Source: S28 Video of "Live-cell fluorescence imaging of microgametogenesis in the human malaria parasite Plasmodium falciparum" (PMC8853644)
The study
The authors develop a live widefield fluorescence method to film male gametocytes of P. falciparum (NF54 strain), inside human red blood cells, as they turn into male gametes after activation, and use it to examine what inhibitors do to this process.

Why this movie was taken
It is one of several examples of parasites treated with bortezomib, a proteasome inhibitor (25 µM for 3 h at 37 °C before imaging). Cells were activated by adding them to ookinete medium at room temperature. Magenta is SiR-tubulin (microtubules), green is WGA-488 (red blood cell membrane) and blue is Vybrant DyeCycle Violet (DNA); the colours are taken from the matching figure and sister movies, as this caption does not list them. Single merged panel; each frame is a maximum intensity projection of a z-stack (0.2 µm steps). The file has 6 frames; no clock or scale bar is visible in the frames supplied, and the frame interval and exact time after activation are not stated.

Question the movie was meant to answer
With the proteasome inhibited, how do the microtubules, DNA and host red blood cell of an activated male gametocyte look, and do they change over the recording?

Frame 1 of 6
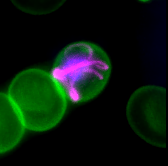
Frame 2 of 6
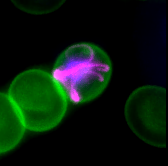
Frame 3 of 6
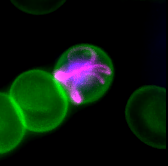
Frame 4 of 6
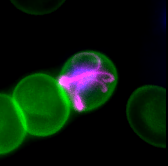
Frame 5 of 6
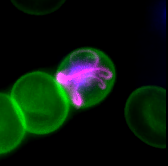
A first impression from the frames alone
Microtubule bundles end in closed hairpins, hooks and slots instead of coils around the nucleus. Seen: the strand pair beyond the DNA closes into a rounded loop (teardrop in frames 4-5), the shorter strand beside it ends in a hook (clearest in frame 5), and the short dense block opens into a slotted loop (frame 5, slit in frame 6). Three bundles in one cell share the same fold. Established: axonemes normally coil around the nucleus before release. Inference: axonemes may have elongated against the host boundary without being guided around the nucleus, or long gametocyte microtubules buckled as the cell rounded. A failure of coiling rather than of assembly would be a specific proteasome-linked defect. It could also be a generic result of toxicity.

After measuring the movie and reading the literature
Tight microtubule loop in one drug-treated parasite
In one drug-treated malaria parasite two of three reported microtubule ends really do fold back into a loop and a small hook, but one untreated parasite from the same study also shows a wider hook, and nothing here shows that blocking the proteasome stops the strands from coiling.

First, what could not be tested. No z-slices, axoneme marker or time-matched vehicle cells are available. Real folding in depth, axoneme identity and any drug cause are therefore open.

Male malaria gametocytes normally build axonemes that coil around the nucleus before release. The first reader saw three folded bundles in a bortezomib-treated cell and suggested a failure of coiling rather than of assembly.

In this one cell two of the three folds are seen. Beyond the DNA, two limbs meet at a rounded tip in six of six frames, with a clear enclosed gap in four. The neighbouring strand is hooked in three of six. The slot in the dense block is a narrow dip on a saturated structure and never a closed hole. The loop opens between frames 3 and 4, when the cell moves most, so viewing angle may contribute. A pale strand the reader did not count here arcs broadly inside the host rim, so not every strand is folded.

Among untreated cells, S1 has a free strand bent back in an L or J (one of two movies); S4 has none. On rechecking, the deep holes my detector reported in S1 were background at the crop corners. The real ones are shallow (15-23%) and present in four of eight frames, so this comparison rests on visible shape. It shows that hooks are not exclusive to the drug, not that the same tight hairpin occurs without it. The treated bends are tighter, about 0.3-0.4 µm against 0.7-0.95 µm, from hand-picked points. Of the other treated movies only S27 is sharp enough to score, and it has two tapering horns and no hairpin. S27 is also inside an intact host, which counts against confinement as a sufficient cause.

Coiling cannot be separated from assembly. The authors report no more than three truncated axonemes, from one end, with lowered tubulin and DNA signal. My projected lengths are about 2.5-6.5 µm against about 14 µm normally. Four visible projections fit the authors' count only if some are one strand or spindle. Leftover subpellicular microtubules are unlikely, given their early loss in normal cells.

The source shows this cell in Fig 4Ciii and S3 Fig without discussing end shape. Short or aberrant axonemes are known in mutants. What is new is one cell's end shape.

My reading, at about 65%, is short, curved axoneme-like strands in an unreleased cell: a known truncation phenotype seen in more detail. Scoring bend radius in z-stacks of many timed treated and untreated cells would decide.

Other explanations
(a) Two unrelated strands or an obliquely viewed arc in projection, about 15% for the loop, higher for the slot. For: only projections are supplied; the loop widens as the cell moves; in untreated S4, crossing strands alone give shallow enclosed holes (12-20%, 3 of 5 frames). Against: continuous rounded tip in 6 of 6 frames and a deeper hole (25-55%). Not testable: the Fig 4Ciii rendering is too thick.

(b) Specific failure of coiling under proteasome inhibition, about 10%. For: bends tighter than in S1; no comparable tight bend in 2 untreated movies. Against: an untreated hook exists; the paper also reports few, short axonemes and low DNA signal, so coiling cannot be separated from assembly; one strand in this cell arcs broadly; 0 of 1 scorable other treated movie repeats it.

(c) Leftover subpellicular microtubules buckled on rounding, about 5%. Against: they are lost within about 1-3 min of activation in normal cells and this signal radiates from dense foci. Whether bortezomib delays that loss is untested.

(d) Bundling by the docetaxel-based dye SiR-tubulin, about 5% as sole cause. Both treated and untreated cells carry it, so it could contribute to either hook. No dye-free control was seen.

(e) Clipping or deconvolution texture: plausible for the slot, not for the unclipped loop.

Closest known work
Nearest is the source, PMC8853644 (opened): same cell, reported as truncated axonemes. What is left as new is only the description of end shape in one cell.
PMC10719364 (opened, passages): normal P. berghei axonemes coil around the nucleus as a band, by volume electron microscopy; no drug.
PMC8789139 (opened, passages): expansion microscopy of activated gametocytes; about 14 µm coiled axonemes; early loss of subpellicular microtubules.
PMC11144265 (opened, passages): Rbpm1 knockout gives aberrant, unbundled axonemes at 8 min where wild type is coiled; different cause, no hairpins in the passages read.
PMC11933671 (opened, passages): cites cdpk4 mutants with short, incomplete axonemes and srpk1 mutants with misplaced basal bodies; no drug.
PMC4441282 (SAS-6, opened, searched for loop/coil/curved/bent/circular): only protein coiled-coil text returned.
PMC6696982 (kinesin-8B, not opened, abstract only): flagellum formation disrupted.
Seven searches returned no other paper on bortezomib and axoneme shape.

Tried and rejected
Correction on rechecking a check: the deep 'holes' in S1 (69-89%, frames 301, 316, 341) lie at the corners of the crop, outside the cell, and are background pockets; I withdraw them. The true S1 loop, at the hook, gives only shallow holes: depth 15, 19, 23 and 18% in frames 286, 316, 331 and 341, none in the other 4 of 8. The S1 comparison therefore rests mainly on the visible hook and its bend radius.

The hole detector found the large arc in S28 in 6 of 6 frames (positive control), the loop in 4 of 6 and the slot in 0 of 6; S27 0 of 4; S4 3 of 5, shallow. S25 and S26 could not be scored (volume renderings with a small inset). Saturation, drift and repeats checked: no repeated frames; summed red 225-233 thousand, so little bleaching. S28 has no clock, so stages cannot be matched. Differences in deconvolution and display between movies may affect hole depth.

